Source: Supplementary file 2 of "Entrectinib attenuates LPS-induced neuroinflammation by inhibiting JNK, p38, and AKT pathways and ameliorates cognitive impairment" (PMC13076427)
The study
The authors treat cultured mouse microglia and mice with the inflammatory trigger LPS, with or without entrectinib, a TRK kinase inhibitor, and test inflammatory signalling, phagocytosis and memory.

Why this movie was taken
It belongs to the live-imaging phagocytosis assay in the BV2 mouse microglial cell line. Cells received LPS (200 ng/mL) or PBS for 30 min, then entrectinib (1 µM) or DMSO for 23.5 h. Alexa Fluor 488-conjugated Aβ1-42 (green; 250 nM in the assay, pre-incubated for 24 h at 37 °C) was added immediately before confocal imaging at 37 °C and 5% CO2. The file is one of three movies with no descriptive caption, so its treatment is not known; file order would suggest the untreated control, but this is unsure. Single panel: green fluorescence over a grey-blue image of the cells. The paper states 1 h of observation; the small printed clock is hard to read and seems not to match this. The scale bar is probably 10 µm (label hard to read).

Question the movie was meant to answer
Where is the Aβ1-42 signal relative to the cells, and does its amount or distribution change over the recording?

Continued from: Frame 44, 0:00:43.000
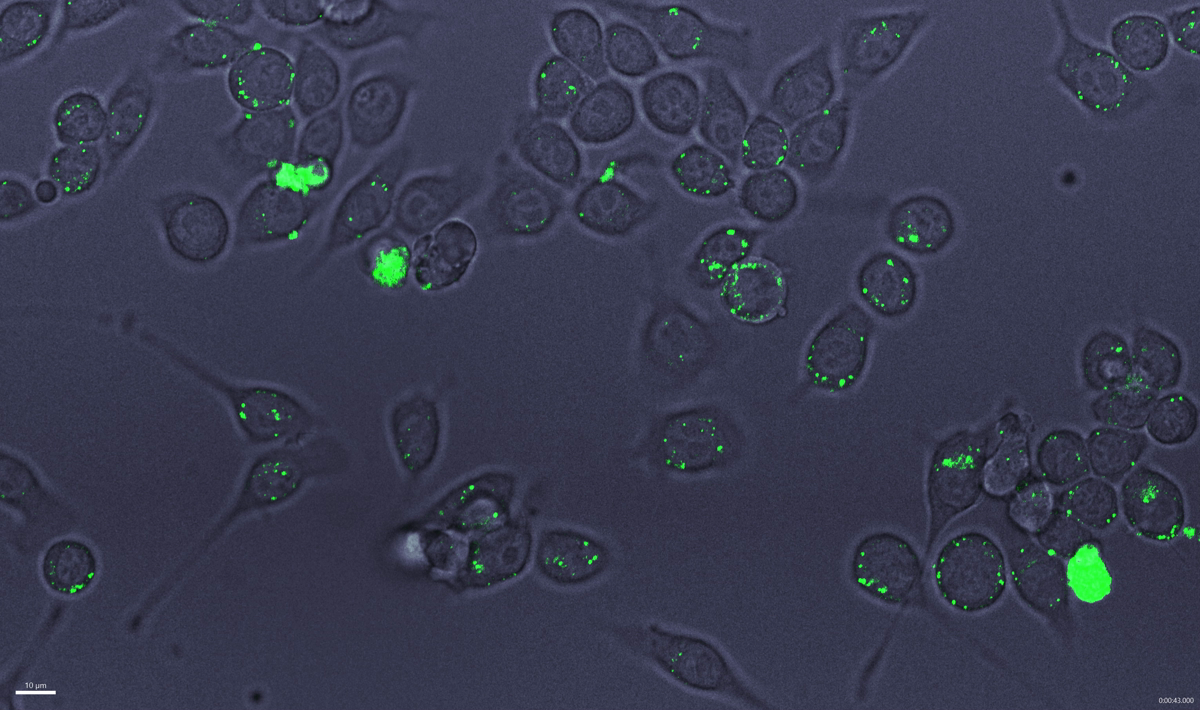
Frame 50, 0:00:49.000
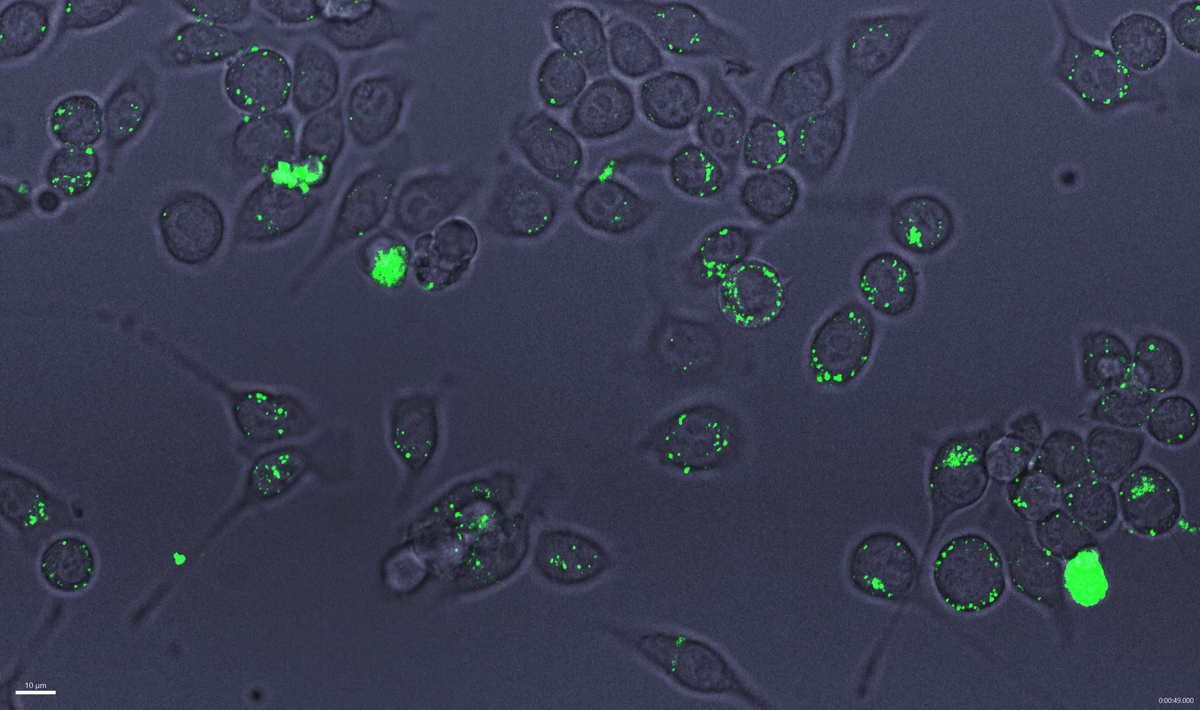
The BV2 cells are holding their Aβ in the stores they have just built and still adding to them, which supports retained cargo over chance surface contact. The dense juxtanuclear patches in the cell flanking the daughters and in the right-hand elongated cell persist and grow by roughly half despite flickering, and the uppermost round cell right of centre consolidates its spots into a clump at one pole. Others differ: the large round cell fills the thin cytoplasm around its nucleus, and the big round cell at the left of the right-hand cluster thickens a ring at its rim, so cells remain at different stages or vary in uptake.

Both daughters of the right-hand division now carry discrete puncta, the upper one as a smooth sphere, which fits living cells. In the lower central cluster the daughter that had left focus returns to the plane, stretches out and ends as a smooth sphere beside its sister; whether both survive is unclear.

The remnant of the first brilliant body lights up again for several frames before dimming at 0:49. Its earlier fading therefore cannot be read simply as clearance; movement through the focal plane or renewed binding must account for part of it. A large aggregate appears beside a spindle cell's process only at the very end, probably having drifted in, so extracellular Aβ is not exhausted.

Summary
BV2 microglia capture Aβ at their surfaces and appear to move it into vesicles. At 0:00 most cells carry no detectable peptide; it sits in a wedged clump, at cell margins and on a few compact bodies, probably dying cells. By 0:04 aggregates have spread along some cell contacts, and from about 0:10 to 0:23 most intact cells gain a few puncta. Small bright spots in the field rise from about 25 at 0:00 to 85 at 0:23 and 350 at 0:49. Between 0:43 and 0:49 some cells gather puncta into dense juxtanuclear patches, as dynein-driven transport of endosomes would do, while others keep peripheral rings. From other work, scavenger receptors and TREM2 promote such uptake (CD36 and TREM2: PMC5593901); this movie identifies no receptor. Three other processes run alongside. Two rounded cells, nearly free of Aβ, divide between about 0:30 and 0:35, and daughters then pick up puncta. Probable dying bodies hold large loads: one fills steadily, one saturates near 0:23, and one fades to a trace before brightening again near 0:46. Cells also ruffle, retract processes and round up. The clock advances one second per frame and probably counts frames; an hour of recording would make each roughly a minute, which suits the speed of the divisions.

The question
This movie answers it largely. Aβ shifts from a few extracellular or corpse-associated deposits (0:00, 0:04) to puncta within the outlines of most intact cells (0:23, 0:37, 0:49). The area of these small puncta rises about eightfold, against less than twofold for the large deposits, which drift in and out of focus. Juxtanuclear patches at 0:49 favour internalisation, but a single plane without a membrane or lysosomal marker cannot prove it. Degradation is not shown. The study's two sister movies help: in one, labelled bodies are present but small spots rise only from about 18 to 30; in the other they rise from about 12 to 200, in a sparser field than this one. This culture therefore belongs with the strong accumulators. All three movies lack treatment labels, fields differ in cell number, and each is a single recording, so the difference cannot yet be attributed to LPS or entrectinib.

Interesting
1. Aβ loads one pale body almost all at once near 0:23, after a one-frame flash near 0:14, while the first brilliant body loses its label and partly regains it near 0:46. Membrane rupture could expose internal binding sites, but bodies turning through the focal plane could produce much of this. Confidence in rupture is low to moderate, and in removal by neighbours low. Propidium iodide with annexin V, and z-stacks of separately labelled neighbours, would test both.

2. Two large granular cells stay almost free of Aβ, then furrow and split within a few frames of each other. Mitotic cells shut down clathrin-mediated endocytosis and restore it in late anaphase (PMC3924242), which could explain both their low load and the puncta on daughters soon afterwards. I am confident of division, much less that mitosis causes the low uptake. A histone reporter with per-cell Aβ counts before and after division would test it.

3. Uptake varies between neighbours: by 0:49 one round cell on the left shows only rare, intermittent puncta, others carry rings and a few have juxtanuclear patches. This could reflect receptor level, cell-cycle stage or trafficking stage. The variation is clear, its cause unknown. LysoTracker, surface-fluorescence quenching and TREM2 or CD36 staining, scored cell by cell, would help.

